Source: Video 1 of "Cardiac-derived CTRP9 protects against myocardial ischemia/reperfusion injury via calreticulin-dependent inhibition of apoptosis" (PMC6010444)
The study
The authors raise or lower CTRP9 in mouse and rat hearts and in cultured neonatal rat cardiomyocytes, expose them to real or simulated ischemia/reperfusion, and test what CTRP9 made by the heart itself does, and through which binding partners and signalling pathways.

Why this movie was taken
The caption says only "Video 1" and the text does not describe it, so the content is inferred. It is probably a fluorescence recording of living neonatal rat cardiomyocytes in culture infected with lentiviruses. In the paper, GFP (green) marks cells infected with CTRP9-overexpression or control virus; RFP marks cells infected with control virus or virus carrying shRNA against calreticulin or AdipoR1. Orange to yellow cells may carry RFP or both markers; this is not stated. Which viruses were used, and whether the cells had simulated ischemia/reperfusion, is unknown. Single panel; no clock, frame interval or scale bar is given.

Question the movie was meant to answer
Not stated; probably, which cells carry each fluorescent marker after infection, and what do the living cells look like and do during the recording?

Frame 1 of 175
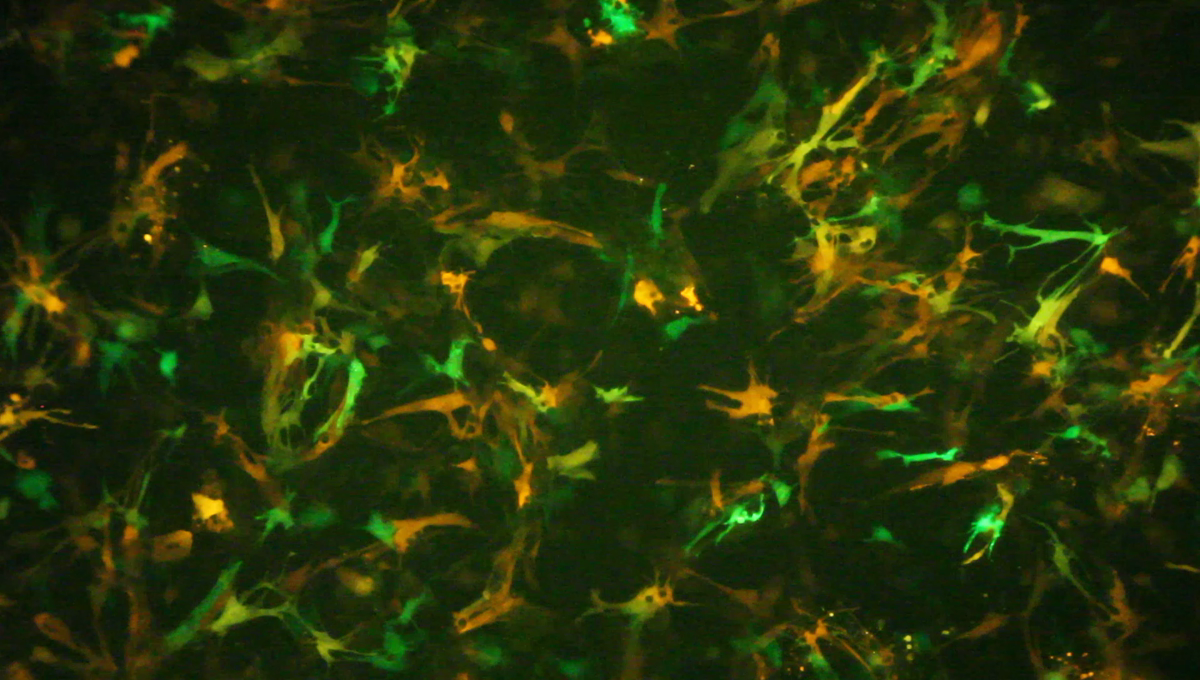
These are probably neonatal rat cardiomyocytes, which in culture spread, join their neighbours through adhesive and gap junctions, and often beat spontaneously as calcium released from the sarcoplasmic reticulum drives their sarcomeres. Lentiviruses insert their cargo into the genome, so each infected cell makes its own GFP, RFP or both. If the GFP virus carries CTRP9, GFP marks the producing cells, but the secreted protein could also act on unmarked neighbours. RFP may mark cells with a control virus or with knockdown of calreticulin or AdipoR1, the candidate partners through which CTRP9 would signal. The reporters show infection, not CTRP9 level or receptor loss.

The culture is now a mosaic: some cells are mainly GFP-positive, many carry strong RFP, and cells of intermediate hue probably express both, although overlapping cells could look similar. Most labelled cells are attached and spread, with tapering or branched processes that meet or cross in clusters, so contraction could pass between them. Dark areas may hold uninfected cells. Several cells contain round, unlabelled spaces, possibly vacuoles, and a few compact bright cells and scattered puncta may reflect stress or death, but neither proves ischemic injury. Shape alone cannot exclude cardiac fibroblasts, and beating cannot be judged from one frame.

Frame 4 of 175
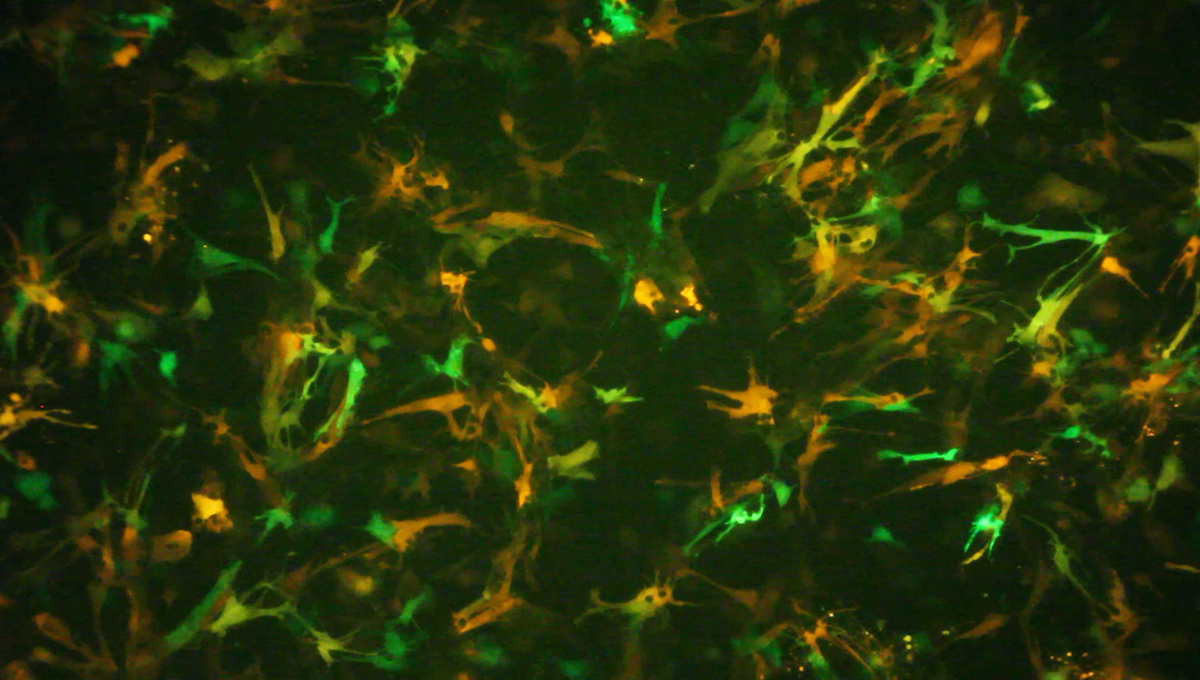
The culture contracts: between frames 1 and 4 labelled cells across the field are pulled toward local centres, almost the whole shortening phase of one beat. The movement is tiny, about 1 to 2% of a cell's length at most, so it is easily mistaken for flicker, but it is coherent over the field and points in different directions in different places, which camera shake would not produce. The small star-shaped, mainly GFP-positive cell and the RFP-positive cell at the edge of the cluster beside it move toward a common point between them.

This identifies living, electrically active cardiomyocytes. In such cells an action potential opens calcium channels, the sarcoplasmic reticulum releases more calcium, and the sarcomeres shorten. If the file plays at about 30 frames per second, this pull takes roughly 0.1 s, a plausible contraction speed. A moving cell need not be the one contracting, because neighbours can drag it. Marker brightness is steady, as expected for proteins that accumulate over hours, and says nothing about CTRP9 secretion.

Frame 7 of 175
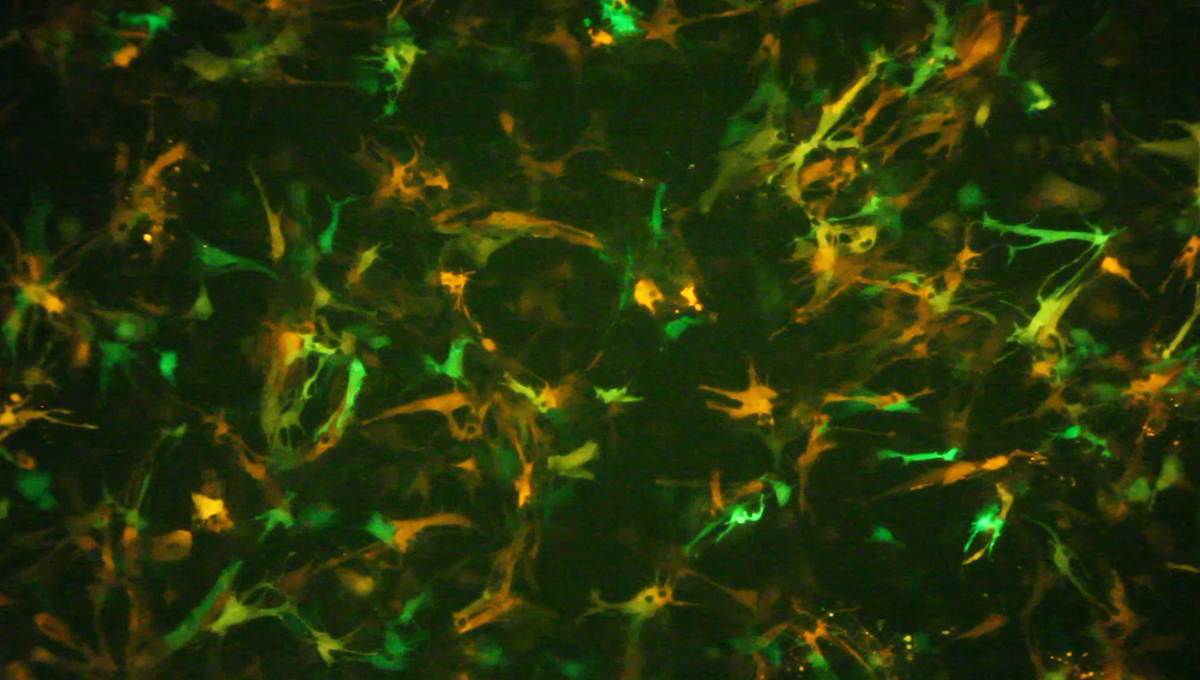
The cells reach peak shortening at about frame 6 and begin to let go by frame 7. At the peak, the two compact, strongly RFP-positive cells beside the central cell-poor area sit displaced toward the tip of the long RFP-positive cell that borders it, and that tip is displaced toward them, closing about 1.5% of the distance between them. They converge on a spot where labelling is faint, so the pull probably comes from a weakly labelled or uninfected myocyte lying between them.

The crowded clusters reach their peak within about a frame of the rest. In other cultures of neonatal rat myocytes, gap junctions pass the action potential between cells, and such near-simultaneous shortening is what that coupling would produce here. The compact cells move as intact bodies without blebbing or rupture. Their shape may still reflect stress, but it gives no evidence of ongoing death.

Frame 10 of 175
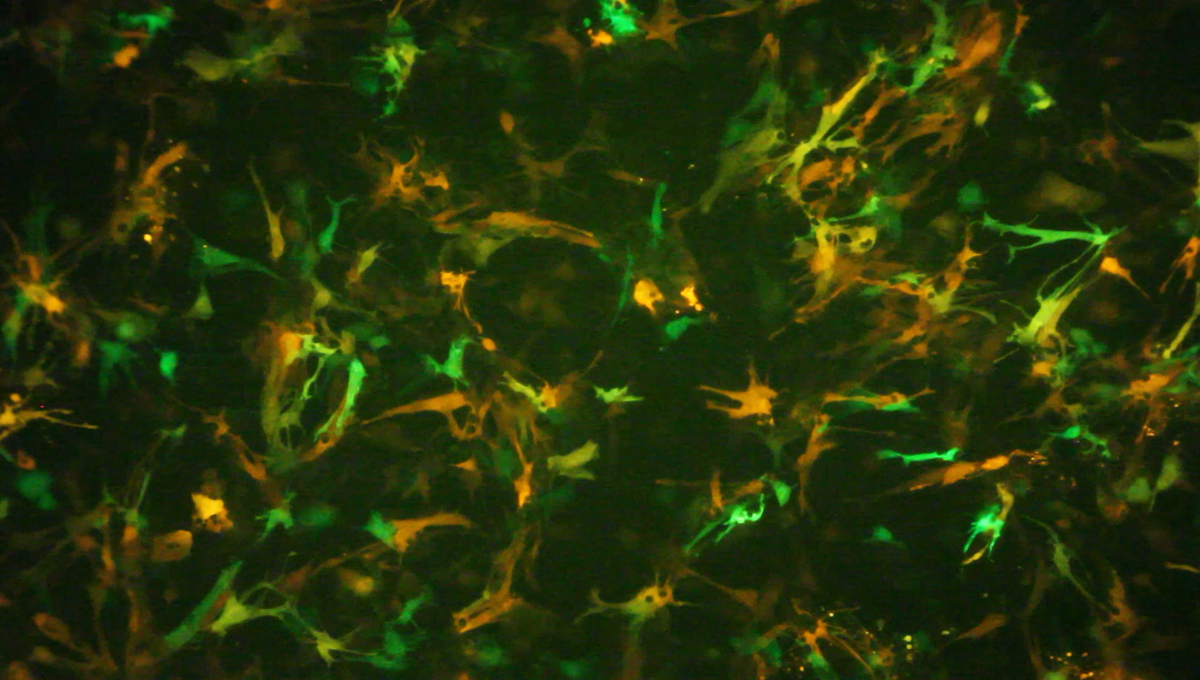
The cells relax: between frames 7 and 10 the displaced bodies and processes recoil most of the way toward their resting positions. In relaxing myocytes calcium is pumped back into the sarcoplasmic reticulum and exported, the cross-bridges release, and stretched neighbours and adhesions pull the cells out again. The recoil is slower than the pull that preceded it, the usual asymmetry of a heartbeat.

The star-shaped RFP-positive cell beside the cell-poor area and the overlapping GFP- and RFP-positive pair next to it had been drawn slightly together, by less than half a percent of the distance between them, and now move apart again. The star's outer arms show no movement that can be separated from noise, so they are probably anchored to the dish, and the beat is felt mainly at the body. Cells of both marker types take part, so nothing here separates the infected groups or shows an effect of CTRP9.

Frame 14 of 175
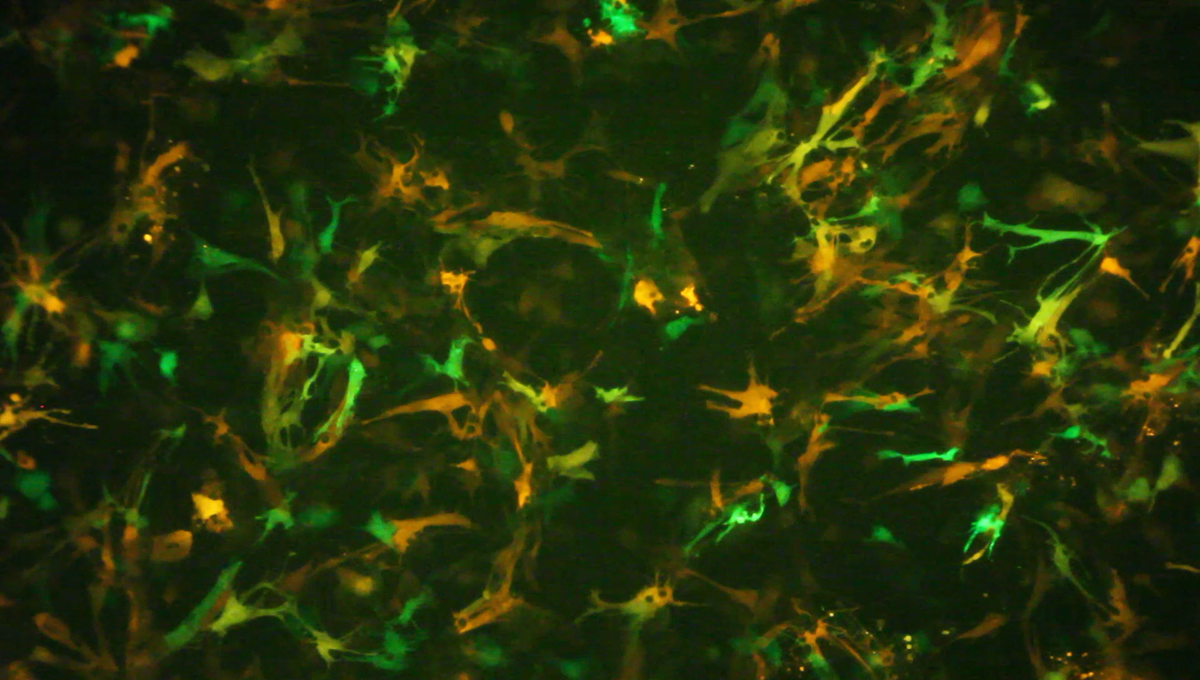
The culture completes its relaxation and is at rest by frame 14, with every labelled structure back close to where it began. Movement slows as the last displacement is lost, which suggests that the sarcomeres are nearly free of cross-bridge tension and that passive stiffness now sets the cell shapes.

The ring-like cluster of GFP- and RFP-positive cells shows how unevenly the beat strains the network. One end of the ring and the brightly GFP-positive cell along one side were shifted by only about 0.3% of the ring's length during the beat and return with it, while the opposite side stayed almost fixed. The thin strands across the unlabelled gaps keep their attachments. The gaps may hold uninfected cells that share the load, and firm adhesions probably explain the still side. A compact, strongly RFP-positive cell nearby remains intact, with no sign of active death.

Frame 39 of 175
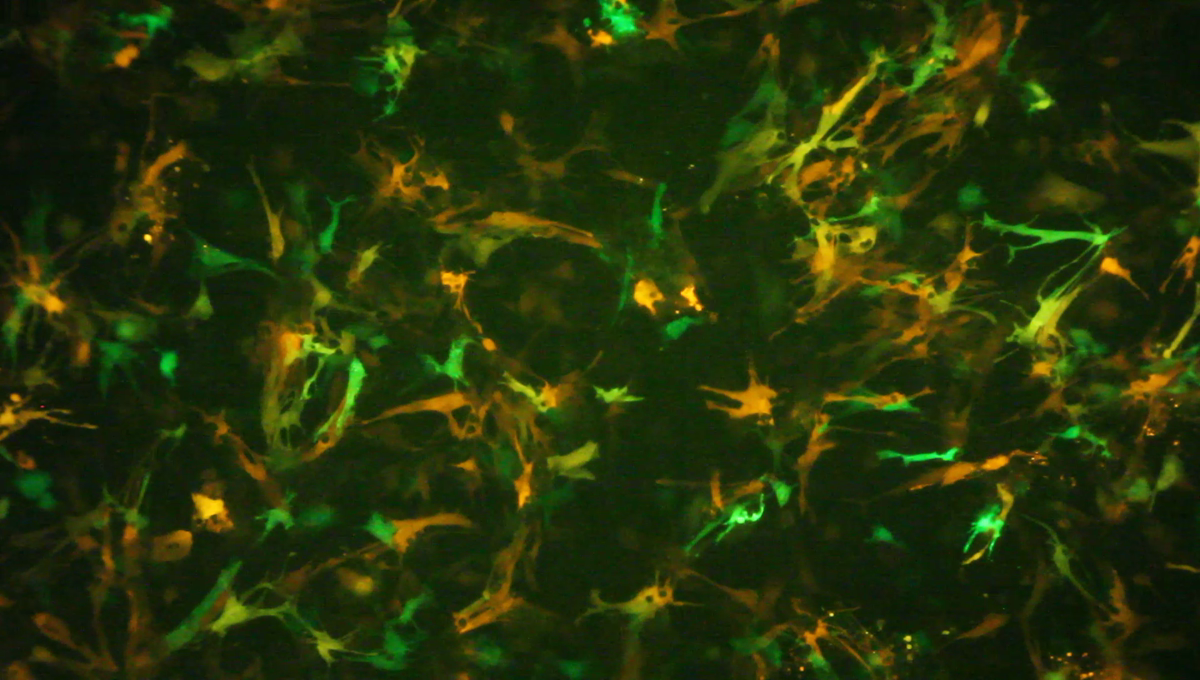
The cells beat twice in this stretch, reaching peak shortening near frames 18 and 31 and resting again at frames 26 and 39. Because frames 14, 26 and 39 all fall in the relaxed phase, they look alike, and the beat appears only in the frames between. One beat follows another after about 12.7 frames, which is about 140 per minute if the file plays at 30 frames per second. Control cultures of neonatal rat cardiomyocytes beat at a similar 129 per minute (PMC3440323).

Each beat repeats the same pattern of pulls. The RFP-positive cell at the edge of the central cluster and the star-shaped, mainly GFP-positive cell beside it are again drawn toward a point between them and released. The regular interval suggests one pacemaking source or tightly coupled cells setting the rhythm. The compact, strongly RFP-positive cells are carried back and forth but stay intact.

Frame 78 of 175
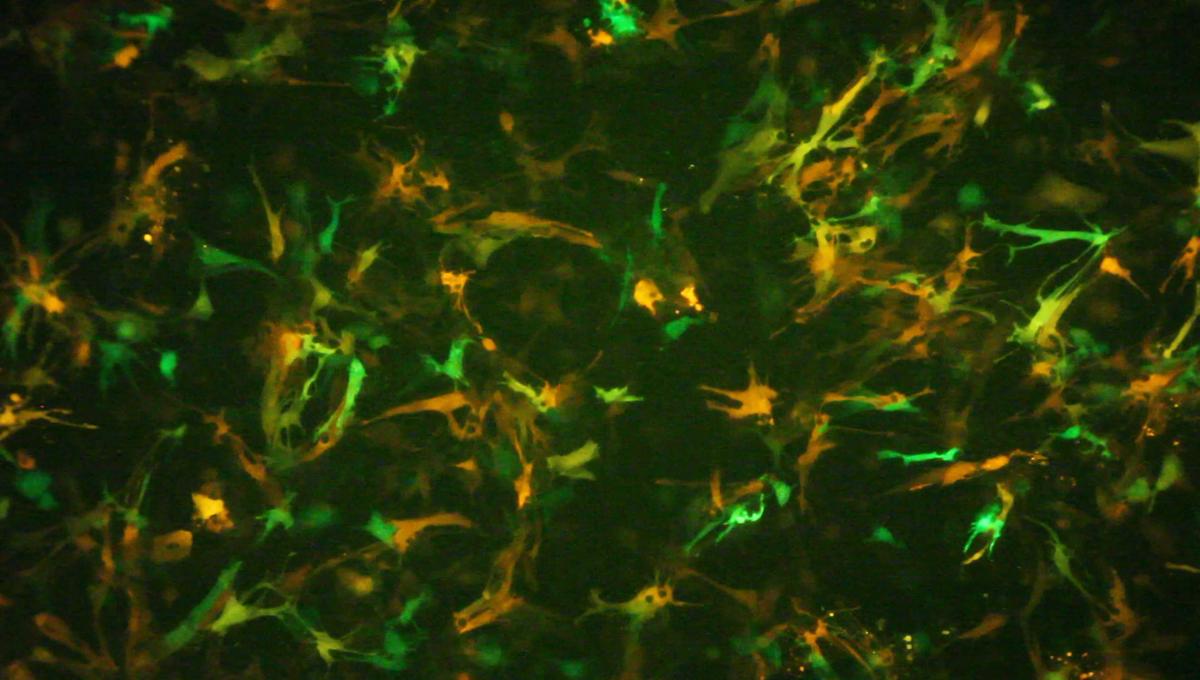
The culture keeps its rhythm, beating three more times with peaks near frames 44, 56 and 69, and it is relaxed again at frame 78. The interval barely changes, so the electrical drive is regular and the cells recover fully between beats. The displacements are the same from beat to beat, with no sign of fatigue, arrhythmia or failing relaxation.

The branched GFP-positive cell and the cell of intermediate hue, which may express both markers, are joined by long, thin strands and move together. Both ends shift with each beat by about a fifth of a percent of their own separation, and the strands are stretched by even less. The pair therefore rides on its surroundings more than it shortens along the strands. The strands could belong to fibroblasts or to the ends of myocytes. The changing haze in the image does not account for the beat, which displaces cells in opposite directions in different places. Marker brightness is unchanged and reveals nothing about CTRP9 signalling.

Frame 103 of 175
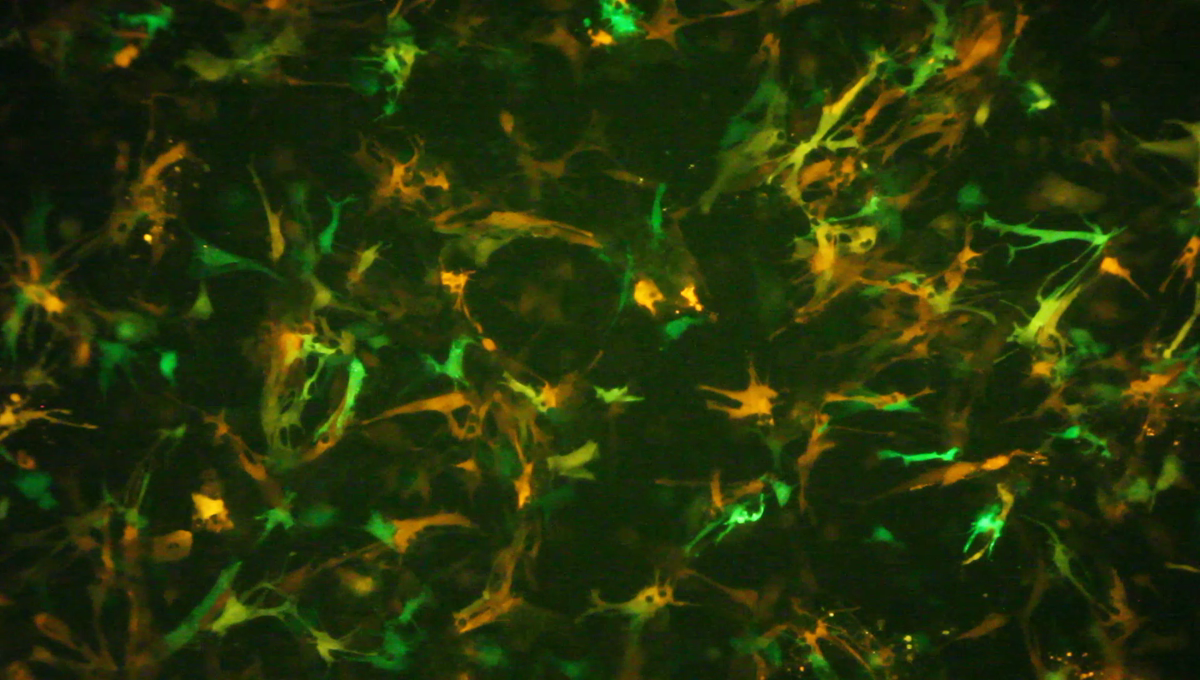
Two more beats pass, peaking near frames 82 and 95, and the cells are back at rest at frame 103. In the crowded region beside the cell-poor area, GFP-positive, RFP-positive and intermediate cells are drawn inward together toward shared centres, so contraction is pooled across a network and does not belong to one marker group. The overlapping GFP- and RFP-positive pair below this region moves as a unit while keeping its alignment.

The crowded region moves slightly earlier than the far side of the culture, by less than one frame, about 0.02 s at 30 frames per second. This order could mark an impulse arriving there first and spreading through gap junctions. It could also arise because cells under different loads begin to move at different times, and a calcium or voltage dye would be needed to decide. Fibroblasts in the network would be carried passively or could add weak coupling of their own.

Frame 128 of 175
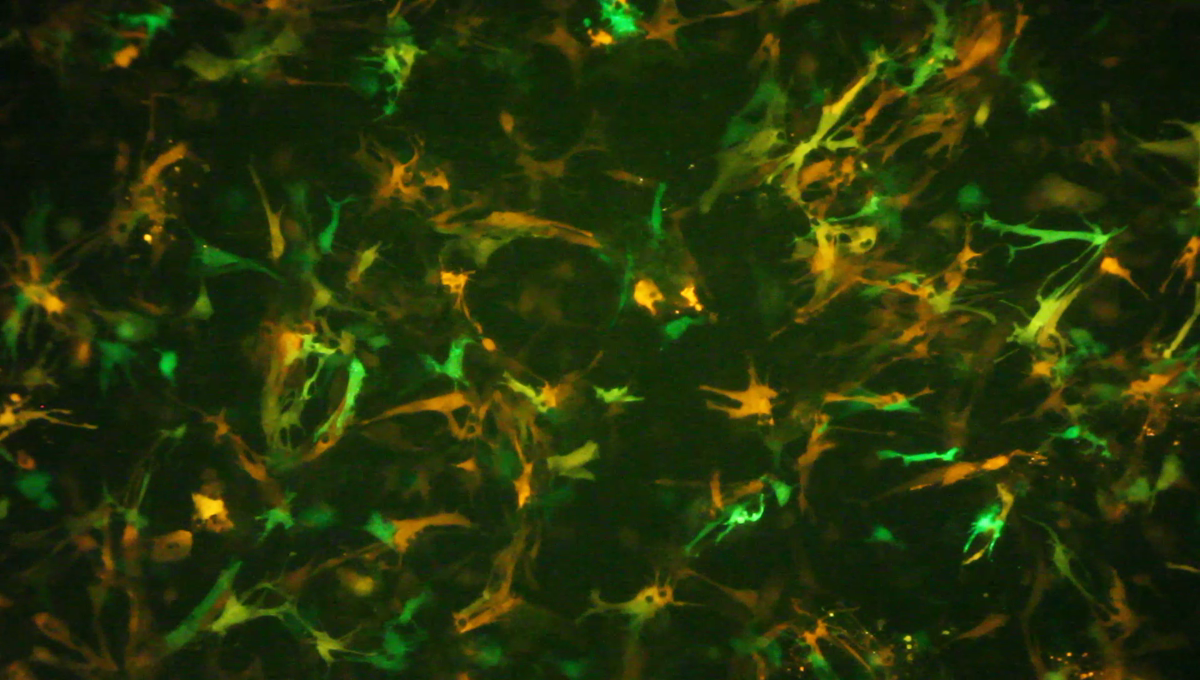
The rhythm continues with beats peaking near frames 108 and 121, and the cells are relaxed again at frame 128. The slender GFP-positive cell and the long RFP-positive cell beside it are drawn toward each other by about 1% of the distance between their centres at each beat, then part again. Two differently marked cells are thus loaded in the same cycle, either because both contract or because another myocyte pulls on both.

The RFP-positive puncta beyond the tip of the long cell move with it at each beat, in the same direction and by a similar amount. They are therefore probably attached to beating cells or lie inside them, for example as beads along a thin process or as vesicles, and are less likely to be debris stuck to bare dish. Nothing is shed during this interval. Past injury remains possible, but the cells here still contract and relax fully, and the stable markers say nothing about CTRP9 signalling.

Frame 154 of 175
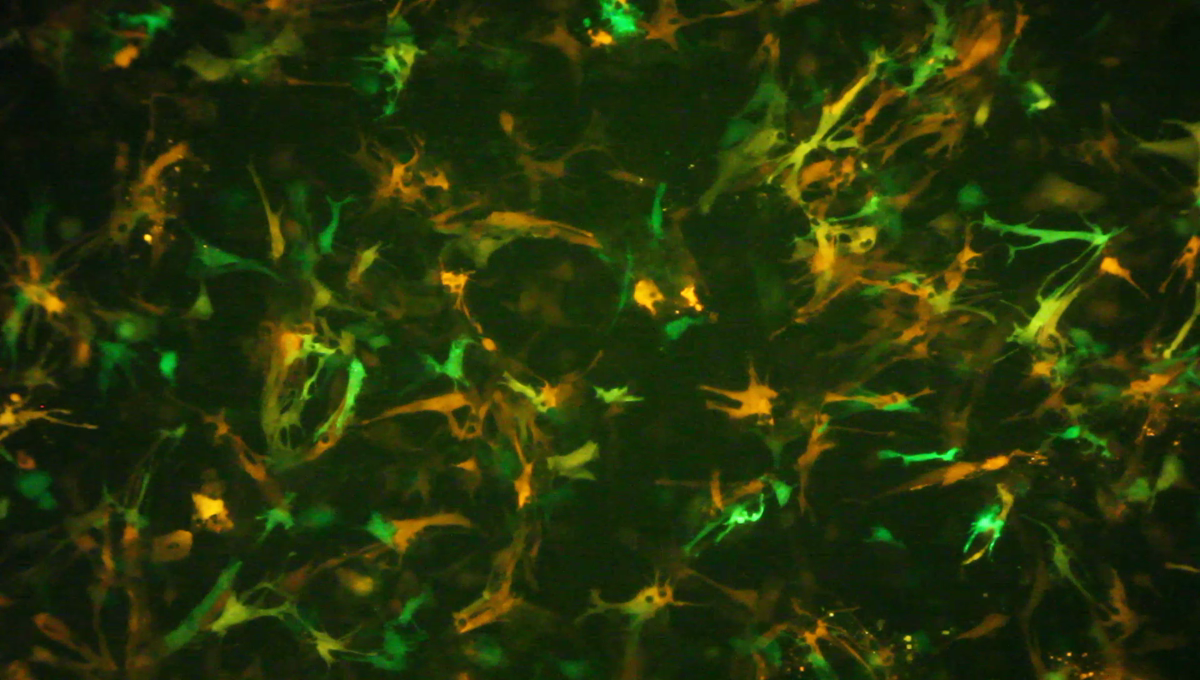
The cells beat twice more, with peaks near frames 133 and 146, and rest again at frame 154. In the cluster beside the cell-poor area, the looped end of an RFP-positive cell is tugged at each beat, while its long tapering arm shows no movement above noise and is probably held by adhesions along its length. The GFP-positive cell abutting a wedge-shaped RFP-positive cell is drawn slightly closer to it, by about half a percent of their separation, and then released. Contraction thus strains contacts between cells of different marker types without breaking them.

The nearby cell of intermediate hue is carried along with its round unlabelled spaces, which persist through the beats. Free GFP and RFP usually diffuse into the nucleus, so these spaces are more likely vacuoles, lipid droplets or gaps in a thin cell than nuclei. Their persistence, with regular beating, gives no sign of rapid swelling or membrane failure, but it cannot exclude slower injury.

